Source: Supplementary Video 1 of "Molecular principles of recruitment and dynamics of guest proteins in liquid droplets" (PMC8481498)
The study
The authors make liquid droplets in vitro from purified p53 (a thermostable, cysteine-modified human p53 tetramer, the "host"), add small amounts of fluorescently labelled "guest" proteins, and use fluorescence microscopy and simulations to study guest uptake and behaviour in the droplets. No cells are present.

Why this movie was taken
It is the basic single-molecule recording, with the guest being the p53 tetramer itself. Alexa488-labelled p53 (0.1–0.5 nM) is mixed with 25 µM unlabelled p53 tetramer in buffer with dextran on a polymer-coated coverslip. Illumination is a thin inclined 488-nm laser sheet (HILO). Single panel, greyscale: white is Alexa488 fluorescence; the large, slightly bright circles are droplets and single white dots are labelled p53 molecules. Molecules were partly photobleached before recording to reduce their number. The text gives 150 ms intervals for this sample; the file has 150 frames and no printed clock, so its real duration is unconfirmed. Scale bar 10 µm.

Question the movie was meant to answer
How do individual labelled p53 molecules behave over time inside and outside the droplets?

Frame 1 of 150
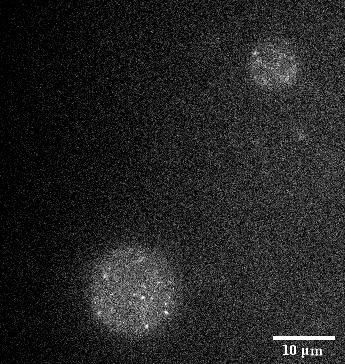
Purified p53 has separated from the buffer into a dense liquid phase, giving two round droplets about 14 and 8 µm across. Each p53 tetramer carries four copies of an acidic, disordered N-terminal region and a basic, disordered C-terminal region. From other work, many weak, mainly electrostatic contacts between such segments are thought to hold p53 droplets together, while dextran crowds the protein and favours condensation. Because these contacts break and re-form, molecules should be able to move through the droplet and exchange with the dilute phase. The labelled tetramers are a trace among 25 µM unlabelled ones, so they report how the host itself moves: how far a molecule wanders, whether it pauses, and whether it crosses the boundary.

At the start, labelled p53 is already concentrated in both droplets. The larger one holds several distinct puncta, both in its interior and near its edge, over a diffuse glow that probably comes from out-of-focus or fast-moving molecules plus some background. The surrounding solution shows almost no clear puncta, apart from one faint patch below the smaller droplet; free tetramers there are scarce and probably move too fast to form a sharp spot. The round outlines fit a liquid shaped by surface tension, but one frame cannot show whether the molecules inside are mobile.

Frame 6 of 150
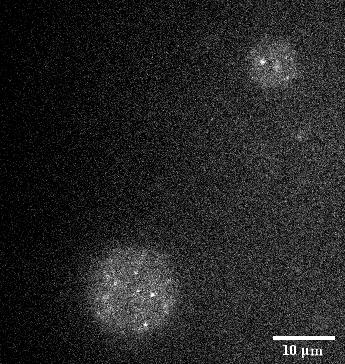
Labelled p53 is clearly mobile within the dense phase, but not uniformly so. In the larger droplet, one punctum toward its upper left stays within about half a micrometre for five frames, and another near the lower rim holds through all six, dimming midway. Spots along the neighbouring rim flicker and shift slightly. Other interior puncta come and go: a bright one above the centre lasts a single frame, although the same place is faintly lit again at frame 6, and a new one appears right of centre by frame 6. The transient molecules probably diffuse through the thin illuminated layer, though blinking or bleaching could also end a spot. The lingering ones may be held by several host contacts at once, or by the coverslip.

In the smaller droplet, a punctum by the edge gives way to one nearly 2 µm further in, which then stays and brightens; this may be one molecule moving inward. Neither droplet changes shape, and no molecule visibly crosses a boundary. The faint patch outside stays put. Over these frames it is a compact punctum with a fainter halo, broader than a single molecule, so it is probably a tiny droplet or a small cluster rather than a free tetramer.

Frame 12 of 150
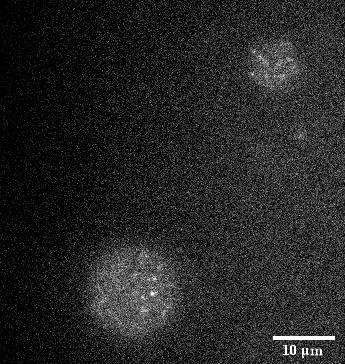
One p53 tetramer, or a small cluster, is held almost in place in the larger droplet while labelled molecules around it turn over. The punctum right of centre stays within about 0.4 µm and almost equally bright for all seven frames, roughly 0.9 s if the 150 ms interval applies. Its steady brightness suggests that it neither blinks nor leaves the lit layer. Such confinement suits several simultaneous host contacts, but coverslip binding or a local aggregate would look the same.

Other stays are shorter. The lower-rim punctum is lost after frame 6, and the upper-left one fades by about frame 9, so neither was permanently fixed, unless its dye bleached. Spots along the lower-right rim flare around frames 7–9 and then weaken, while fainter ones appear near the persistent molecule.

In the smaller droplet, the inner punctum dims at frame 8, returns in place at frame 9, then fades. The edge site is lit again at frames 8–9, and at frame 9 both are bright together, so they hold two molecules rather than one that moved inward. No boundary crossing can be followed, and the patch outside remains.

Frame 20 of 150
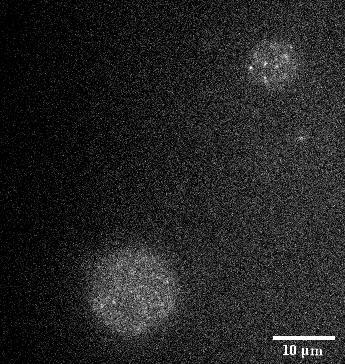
Labelled p53 in the larger droplet goes from a briefly held group to few resolvable molecules, so retention there is temporary. The punctum right of centre is gone at frame 13. A spot about 0.6 µm away then holds during frames 14–16 and weakens, with others toward the neighbouring rim, and no bright one is left by frame 19. That nearby spot may be the same tetramer after a small step, or a newcomer. Escape from the illuminated layer, faster movement, blinking or bleaching could each end these stays. The diffuse glow remains, so the droplet has not lost its labelled p53.

The smaller droplet does the opposite and gathers held molecules. One interior punctum stays within about 0.3 µm from frame 13 to 20, roughly 1 s at 150 ms intervals, and a second, weaker one about 2 µm from it is lit in most of these frames. Both are probably held by the host network or coverslip. A rim punctum that appears at frame 16 shifts roughly 0.7 µm along the rim by frame 20 without visibly leaving.

The outside patch carries a sharp off-centre punctum at frames 15–17 that weakens at frame 18 and is bright again by frame 20, within about 0.3 µm. It could be a tiny droplet holding a labelled molecule, as well as the cluster suggested earlier.

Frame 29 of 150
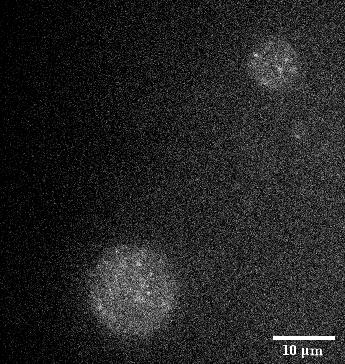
The larger droplet's resolvable p53 falls to almost none at frames 22–24, then recovers, so labelled molecules enter and leave the trackable state while the dense phase itself is unchanged. Two puncta become sharp at frame 27, one near the centre and one by the right rim. Both had weaker signals within about 0.6 µm one to three frames earlier, fitting a slow molecule moving through the light sheet or a blinking dye. A lower-left rim site is occupied at frame 23 and again from frame 25 to 29, perhaps by one blinking, retained tetramer.

In the smaller droplet, molecules are held throughout this lull. The interior punctum, probably the one followed since frame 13, stays in place through frame 28, more than 2 s at 150 ms intervals, and is unresolved at frame 29. Its rim neighbour weakens from frame 25 and is lost by frame 27. The spot now near the upper-left edge was already present at frame 26, when the interior one was still bright, so it is a different molecule. The two droplets are therefore not emptying together, which argues against a change in focus or illumination as the cause.

The outside patch now shows a faint disc with an off-centre punctum, which favours a tiny droplet over a single surface-bound molecule. No boundary crossing is resolved.

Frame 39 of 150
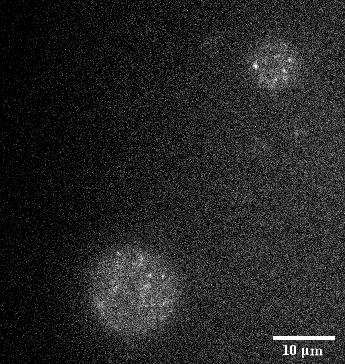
P53 tetramers are held at discrete places in both droplets, some for the whole interval, while others turn over. In the larger droplet, a punctum in the upper-right interior recurs within about 0.3 µm from frame 30 to 39, roughly 1.4 s at 150 ms intervals. The lower-left rim site is occupied again, strongest at frames 33–34, then fades. Such recurrence suits one retained, blinking tetramer, but repeated capture at a favourable patch of host or coverslip would look the same.

In the smaller droplet, the interior punctum that was dark at frame 29 is back in exactly the same place at frames 30–31, as a blinking, retained molecule would be, and then fades. A left-edge punctum appears abruptly at frame 34 and stays almost fixed to frame 39. It may be the upper-left molecule from frames 29–30 after a 1.6 µm move, but nothing links them in between. A right-hand molecule holds from about frame 30, and another below it from frame 36.

In the dilute phase, a distinct spot shows at frame 31 only, about 10 µm from the larger droplet. It was probably p53 or a small cluster briefly touching the coverslip, since a freely diffusing tetramer should blur. A faint patch beside the smaller droplet may be another tiny droplet.

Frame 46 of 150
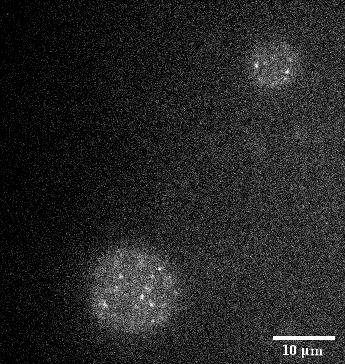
Retention and turnover of p53 continue side by side. In the smaller droplet, two labelled tetramers or small clusters near opposite sides hold their places from frame 39 to 46. The left-edge one has stayed since frame 34, about 1.8 s at 150 ms intervals, while an interior spot is bright only at frame 41. Fixed positions 5 µm apart argue against flow or rotation of the dense phase, but not between host contacts and coverslip binding.

In the larger droplet, an upper-left rim punctum fades after frame 43, whereas one deeper inside stays within about 0.5 µm from frame 40 to 46. More puncta become sharp at frames 44–46, two of them at right-hand interior sites held for two or three frames. These are probably resident molecules slowing or entering the light sheet, since no arrival from the solution is seen. The lower-left rim site is occupied again, which strengthens the case for a retained, blinking tetramer or a recurrent capture site.

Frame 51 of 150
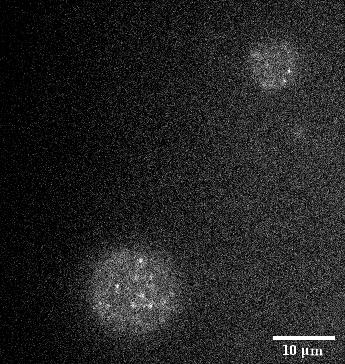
Several p53 tetramers, or small clusters, are held while others are lost, so retention looks local rather than a state of the whole droplet. In the larger droplet, two puncta about 2 µm apart, right of centre, keep their places through frames 46–51, at least 0.75 s at 150 ms intervals. Near the top, a weak, diffuse signal sharpens by frames 48–49 and then stays put, as expected if a molecule settles into the light sheet or is captured. Meanwhile the upper-right punctum fades after frame 48, and the lower-left rim site weakens again.

In the smaller droplet, the left-edge punctum vanishes between frames 47 and 48 after about 2 s almost in place. With no visible path away, bleaching is as likely as release. The opposite punctum, present since before frame 39, remains. A second, about 1.5 µm from it, was bright at frame 45, is weak at frame 47, strengthens at frame 48 and persists. It was therefore a resident that dimmed and recovered rather than a new arrival. No boundary crossing is resolved.

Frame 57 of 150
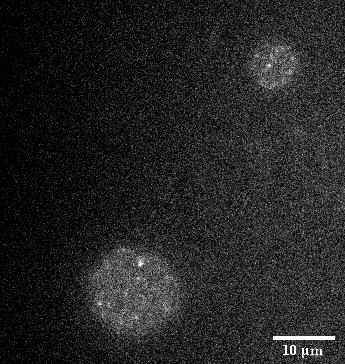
The larger droplet again drops from many resolved p53 molecules to fewer, while one stays held. Near the top, the punctum seen since frames 48–49 remains within about half a micrometre through frame 57, roughly 1.2 s at 150 ms intervals, and ends brighter. It may have settled deeper into the light sheet, or a second labelled tetramer may have joined it.

Of the two molecules right of centre, one is lost abruptly between frames 53 and 54 while still bright, as bleaching or fast release would produce; the other fades by frame 56. A molecule at the upper-right rim is bright at frames 54–55 only. A left-of-centre molecule may step about 0.9 µm between frames 51 and 52, then reappears intermittently there, suggesting move-and-pause motion, though a second molecule would look the same. The lower-left rim site stays occupied and is clear from frame 53, so it is still a lasting holding site.

In the smaller droplet, one right-hand molecule is gone by frame 52 and the other fades by frame 56. An upper-left edge site lit at frame 52 is occupied again at frames 56–57, and an interior site bright at frame 52 is reoccupied at frames 55–57. The diffuse glow persists and no boundary crossing is resolved.

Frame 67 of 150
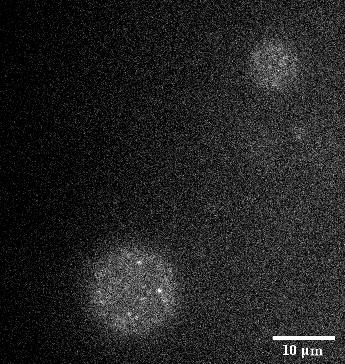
P53 retention in the dense phase is now long at several places. The tetramer or small cluster near the top of the larger droplet has stayed within about half a micrometre since frames 48–49, some 2.7 s at 150 ms intervals. It dims after frame 57, as if a molecule or one of its several dyes was lost, or it shifted in depth. The lower-left rim site is lit throughout, now about as long-lived.

Other sites are used intermittently. A right-hand interior site holds a punctum at frames 60–61, is weak or empty by frame 64, then holds one again at frame 65 that is bright at frames 66–67. Near the lower rim, two sites just over 1 µm apart take turns or light together. In the smaller droplet, several molecules resolve at frames 59–60 and most fade by frames 63–64; the interior site shows again at frame 65, then weakens. Blinking of held molecules or repeated capture by the network or coverslip could explain this.

Far out in the dilute phase, a bright spot appears at frames 58–59 and lies about 5 µm further along by frame 63, missing at frame 60 and smeared at frame 62. If it is one cluster or tiny droplet, it moves 1.5–2 µm between successive frames, much faster than the held molecules, as expected without a host network. A second spot beside it at frame 63 means that more than one body may be involved. It fades by frame 65 without reaching a large droplet.

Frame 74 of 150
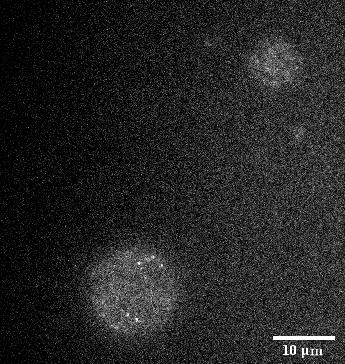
Several p53 tetramers, or small clusters, stay held in the larger droplet while a bright neighbour is lost at once. The molecule near the top keeps its place, now about 3.8 s at 150 ms intervals. It is weak through frame 72 and sharp again by frames 73–74, so its earlier dimming was not simply permanent bleaching. Near the lower rim, one of the paired sites is occupied throughout and its partner on and off; both are lit at frame 74, so they more likely hold two molecules than one hopping between them.

The right-hand interior punctum, still bright at frame 67, is gone by frame 68, through bleaching, blinking or rapid escape. A new upper-right molecule holds from frame 70, while interior spots at frames 71 and 73, about 1.6 µm apart, could be one stepping tetramer or two.

In the smaller droplet, one molecule stays put through frames 68–71, weak at frame 70, is joined by others at frame 71, then fades. Outside, the faint patch beyond its upper-left edge is lit again at frames 72 and 74. It is a small ring about 1.5 µm across that has not moved since early in the movie, so it is probably a tiny droplet with its label near the edge or slightly out of focus, not a passing cluster. No boundary crossing is resolved.

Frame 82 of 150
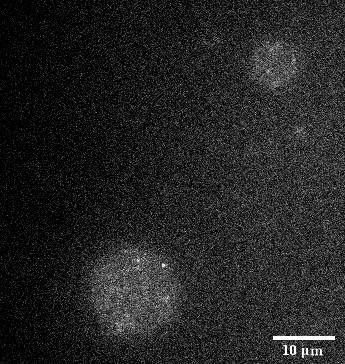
The two most stable p53 tetramers, or small clusters, stay held while most labelled neighbours are lost. In the larger droplet, the top molecule is now about 5 s old at 150 ms intervals and stays within roughly 0.3 µm over this interval. One by the upper-right rim, 4 µm away, is equally fixed and sharpest at frame 82. A third between them fades after frame 75, so even close neighbours differ in how long they are held. A right-hand molecule holds from frame 77.

Left of centre, a bright molecule at frame 78 is followed at frame 79 by one nearly 2 µm away: one tetramer released and recaptured, or two. The lower-rim pair alternates at frames 77–79, then fades, which reopens hopping between the two sites as an alternative to two blinking molecules.

In the smaller droplet, a lower-rim molecule appears at frame 75, stays put through frame 79 and is gone by frame 81, along with a left-edge one. Neither is seen leaving, so bleaching or movement in depth remains possible.

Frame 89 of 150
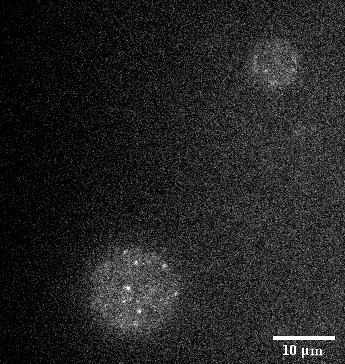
The larger droplet's resolvable p53 population thins and refills while its two longest-held tetramers, or small clusters, stay held. The top molecule is now visible for roughly 6 s at 150 ms intervals. It moves little within this interval but has crept about 0.8 µm since frames 52–55. The upper-right rim molecule stays bright through frame 89 and has crept about 0.7 µm the other way since frame 70. The droplet itself has not moved, so these molecules are held loosely by a slowly rearranging network, which fits poorly with being stuck to the coverslip. The right-hand molecule flickers through frame 86 and is lost by frame 87, when few others resolve.

At frame 88 several interior puncta appear together; a lower one holds its place into frame 89. A bright molecule right of centre at frame 88 is replaced at frame 89 by one about 3.5 µm to its left. One tetramer covering that distance in a single interval would have to move very fast for a dense phase, so two molecules are more likely. The newcomers were probably already inside and slowed or entered the light sheet, since none is seen crossing the boundary.

In the smaller droplet, one lower-left interior site recurs almost in place, suggesting a held, blinking molecule or repeated capture.

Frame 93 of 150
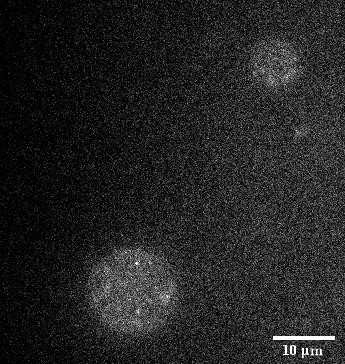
Some p53 tetramers, or small clusters, stay held in the larger droplet while one near its right rim seems to change from held to moving. That molecule keeps its place through frames 89–91. At frame 92 a punctum lies about 0.7 µm further in, and at frame 93 one lies about 1.3 µm beyond that. This fits a tetramer released from its contacts and drifting inward, but a second spot nearby at frame 92 could equally account for the last position.

The top molecule, now about 6.6 s old at 150 ms intervals, stays fixed and sharpens by frame 93. A lower interior one has held since frame 88. The upper-right rim molecule is lost by frame 91, so the second of the long-held pair was not permanently visible. The left-of-centre site is unresolved at frame 90 and occupied again in place at frame 91, suggesting blinking.

In the smaller droplet, the recurring lower-left molecule holds until frame 92, then fades with the others. No molecule is seen leaving either droplet.

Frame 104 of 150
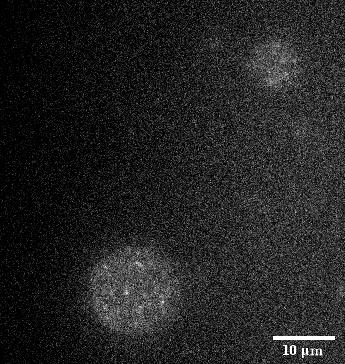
Several p53 tetramers, or small clusters, are held at once near the right side of the larger droplet and then lost one by one, so retention there ends molecule by molecule. At frame 94 both places taken by the possible inward drifter are lit together, and both stay lit to frame 98, so that step was more likely two neighbouring residents appearing in turn. Four molecules are resolved at frame 95. The innermost and the one nearest the edge are lost by frame 99 and a third, the inner of those two neighbours, fades after frame 101. The fourth stays within about 0.3 µm through frame 104, at least 1.3 s at 150 ms intervals.

The top molecule, now about 8 s old, brightens and elongates at frame 100, dims by frame 102 and looks extended again at frame 104. A second labelled tetramer may be visiting, or it may be shifting slightly. Near the centre, a punctum seen at frame 98 and from frame 101 is sharp at frame 102 and holds its place at frame 104.

In the smaller droplet, a lower-rim site recurs. No boundary crossing is resolved.

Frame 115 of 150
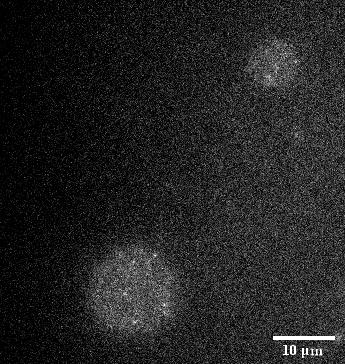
Several p53 tetramers, or small clusters, in the larger droplet disappear and return at the same places, so losing a spot here often does not mean losing the molecule. The right-hand one, bright at frame 108 and again at frame 110, is weak or absent at frames 111–113, then shows again within about 0.4 µm at frames 114–115, 3 s after it was clearly resolved at frame 95. The central one fades by frame 108 and returns in place by frame 111, and a lower-rim site recurs too. Blinking or small shifts in depth of a held molecule explain this most simply, though repeated capture at a favourable spot still fits.

The top molecule, now about 10 s old at 150 ms intervals, peaks around frames 108–109 and then dims, perhaps as a visiting tetramer or one of its own dyes was lost. It now lies about 1.2 µm from where it was at frames 52–55, so it keeps creeping rather than being rigidly fixed. A molecule at the upper-right rim flashes at frame 110, is dark at frames 111–112, and returns in place at frame 113 to hold through frame 115; it could have come from either phase, since its approach is not seen.

In the smaller droplet, a lower-left interior molecule shows at frames 106–108 and 112–113, about 1.2 µm nearer the rim than the site used around frames 83–96, so it is probably a different holding place.

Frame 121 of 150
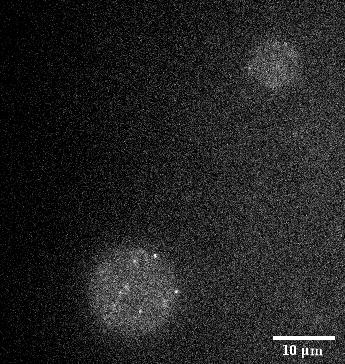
A p53 tetramer, or small cluster, becomes held right at the boundary of the larger droplet. It appears abruptly on the right edge at frame 119 and stays in place, still bright, through frame 121. Its position makes arrival from the solution plausible, but no approach is seen, so it could equally be a resident reaching the interface or a surface-bound molecule.

The upper-right rim molecule has kept its place since frame 113. The top one, now about 11 s old at 150 ms intervals, flares and broadens at frame 118, then shrinks back without moving, probably because a second labelled tetramer briefly joined it. The central molecule is lost after frame 117; at frame 121 two fainter spots lie about 1 µm from its site, and one might be the same tetramer after release.

In the smaller droplet, a weak central molecule holds until frame 120, then fades, while a left-edge one appears. The faint patch outside that droplet at frames 118–120 is the same small, stationary ring seen before, most likely a tiny droplet.

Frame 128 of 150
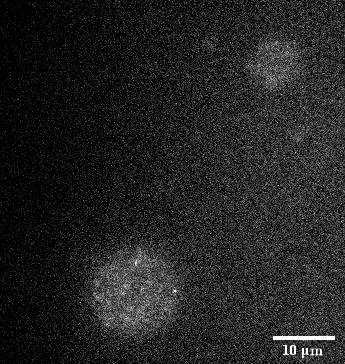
The p53 tetramer, or small cluster, at the right edge of the larger droplet is retained rather than just passing through the boundary. It dims at frames 123–125 and is distinct again by frame 126 within about 0.4 µm, some 1.4 s after its arrival by frame 128 at 150 ms intervals. A held, blinking molecule explains this best, though recapture or surface binding also fits. At frame 122 a second spot shows about 1 µm further in, but nothing links it to entry.

The upper-right rim molecule disappears between frames 126 and 127 while still bright, after about 2 s in place, as bleaching or fast escape would produce. A left-of-centre molecule is strong at frames 123 and 125 but dark at frame 124, is lost at frame 126, and leaves a faint signal in place at frames 127–128, again more like blinking than departure. The spot almost 2 µm away at frame 126 was already faintly lit from frame 122, so it is a different molecule. The top molecule, now about 12 s old, stays held and elongates by frame 128, perhaps with another visitor.

The smaller droplet loses its left-edge molecule by frame 125. The ring-like patch beyond its upper-left edge stays in place, favouring a tiny droplet.

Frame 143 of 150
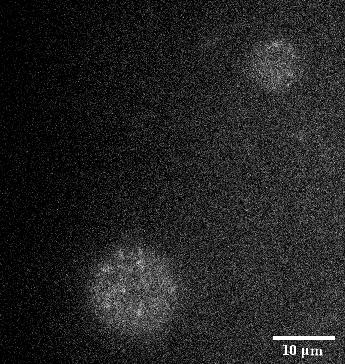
The longest-held p53 tetramer, or small cluster, loses its signal at once and then possibly returns, so its holding site may outlast one dark spell. The top molecule is bright through frame 135, about 13 s at 150 ms intervals, and gone at frame 136, an abrupt loss that suits bleaching, blinking or rapid escape better than slow fading. It stays unresolved to frame 141, and a faint spot lies within about 0.4 µm of its last position at frames 142–143. Recovery from a dark state or a small depth shift fits, as does capture of another tetramer there. The right-edge molecule holds through frame 136, about 2.5 s after arrival, then fades without a visible exit.

Other bright molecules are brief. One right of centre is bright at frames 135–136 and gone by frame 137; another nearly 5 µm away is bright from frame 136 to 138, and since both are lit at frame 136 they are different tetramers. Left of centre, spots recur within about 1.5 µm, compatible with short steps between holding sites or several molecules. By frame 143 mostly dim puncta remain, but the diffuse glow persists. In the smaller droplet, spots turn over without a resolved crossing.

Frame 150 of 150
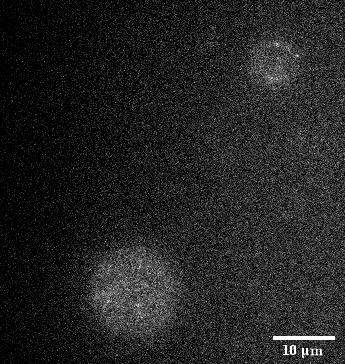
The larger droplet ends with few resolvable p53 molecules, although labelled protein remains inside. Near the top, two tetramers or small clusters about 2.5 µm apart show repeatedly, the inner one holding its place from frame 144 to 148 before it dims; it is still faint at frame 150. The inner one lies 0.6–0.9 µm from where the long-held molecule was last seen, so it may be that molecule after a short move, or a newcomer. A lower molecule holds at frames 143–147 and shows in place again at frame 149. The left-of-centre one is gone by frame 145, when the nearest new spot lies almost 4 µm away, probably a different tetramer.

In the smaller droplet, one molecule near the top stays put throughout, about 1 s at 150 ms intervals. Another becomes held at the right edge at frame 148 and remains there, arriving from an unseen direction.

Overall, the movie shows local holding amid frequent turnover within unchanged droplets. Since the start, the diffuse glow has dimmed by about an eighth in the larger droplet and a quarter in the smaller, with the surroundings steady, so bleaching has probably removed part of the label. Blinking and, for some molecules, coverslip binding remain unresolved, and no boundary crossing was followed.

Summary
Purified p53 tetramers condense into a dense liquid phase. In earlier work on this protein, droplets depended on electrostatic contacts between its N- and C-terminal disordered domains, and dextran promoted them (PMC6969132). The two main droplets keep their round shape, size and place throughout, about 22 s at 150 ms intervals, so the changes are at the level of individual molecules. Labelled p53 is already concentrated inside at frame 1. Most resolved tetramers, or small clusters, last from one frame to about 2 s. Losses outrun arrivals at times in the larger droplet, most deeply at frames 22–24 and more mildly around frames 87, 107–108 and 132–140. Resolvable molecules return each time, except at the end. The diffuse glow, probably fast or out-of-focus p53 plus background, remains but dims by about an eighth in the larger droplet and a quarter in the smaller, probably through bleaching. One molecule near the top of the larger droplet is held from frames 48–49 to 135, some 13 s, while creeping about 1.2 µm by frame 112. The dilute phase shows two lasting small bodies, a disc about 2 µm across and a ring about 1.5 µm across, both probably tiny droplets, and only rare other spots.

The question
The movie answers partly. Inside the droplets, labelled p53 is heterogeneous: some molecules are held for seconds (the top one, present at frames 74 and 104; the smaller droplet's left-edge one, frames 34–47), while others appear for a frame or two. Held molecules are not rigidly fixed: linked spots spread about 0.2 µm² in 1.2 s, an apparent diffusion coefficient near 0.03 µm²/s. That value is biased low, because only slow molecules can be linked. A larger step may occur at frames 51–52, but frames 92–94 are better read as two molecules. In other condensates, single molecules switch between confined and mobile states (PMC10264073), which this movie fits but does not prove. Outside, free tetramers are not resolved, probably because they move too fast; a single-frame spot (frame 31) and a fast-moving body (frames 58–64) show. No boundary crossing is followed, despite an edge arrival at frame 119. Bleaching, blinking and depth movement prevent true residence times from being read by eye.

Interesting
First, holding times span from one frame to nearly ninety, and neighbours differ. The dense phase may contain local networks of stronger contacts. Slow creep inside a stationary droplet, in different directions for the top and upper-right molecules (frames 70–89), argues against glass binding for these two, though not for all. I am confident of the spread, not its cause, and the longest stay may involve more than one tetramer. Imaging well above the coverslip, and at several exposure intervals to separate bleaching from release, would test it.

Second, some sites return after dark gaps, such as the lower-left rim of the larger droplet, lit in most frames from 23 to 68, and the smaller droplet's interior site at frames 28–30. Leaving out the top molecule, the chance that a spot's place is lit falls from about one half in the next frame to 15% after 1.8 s, 4% after 6 s and the level expected by chance after about 9 s. Long-lived capture sites therefore seem uncommon, and I lean toward blinking, retained molecules. Two-colour labelled p53 would show whether different molecules use the same site.

Third, molecules are held at droplet edges, at frames 119–136 in the larger and 148–150 in the smaller. Simulations suggest that an interface can hinder exchange (PMC11424094), so p53 might slow there. The support here is weak: no approach was seen, and spots are no denser at the larger droplet's edge than inside it. Faster three-dimensional tracking, with dwell times compared between edge and interior, would test it.

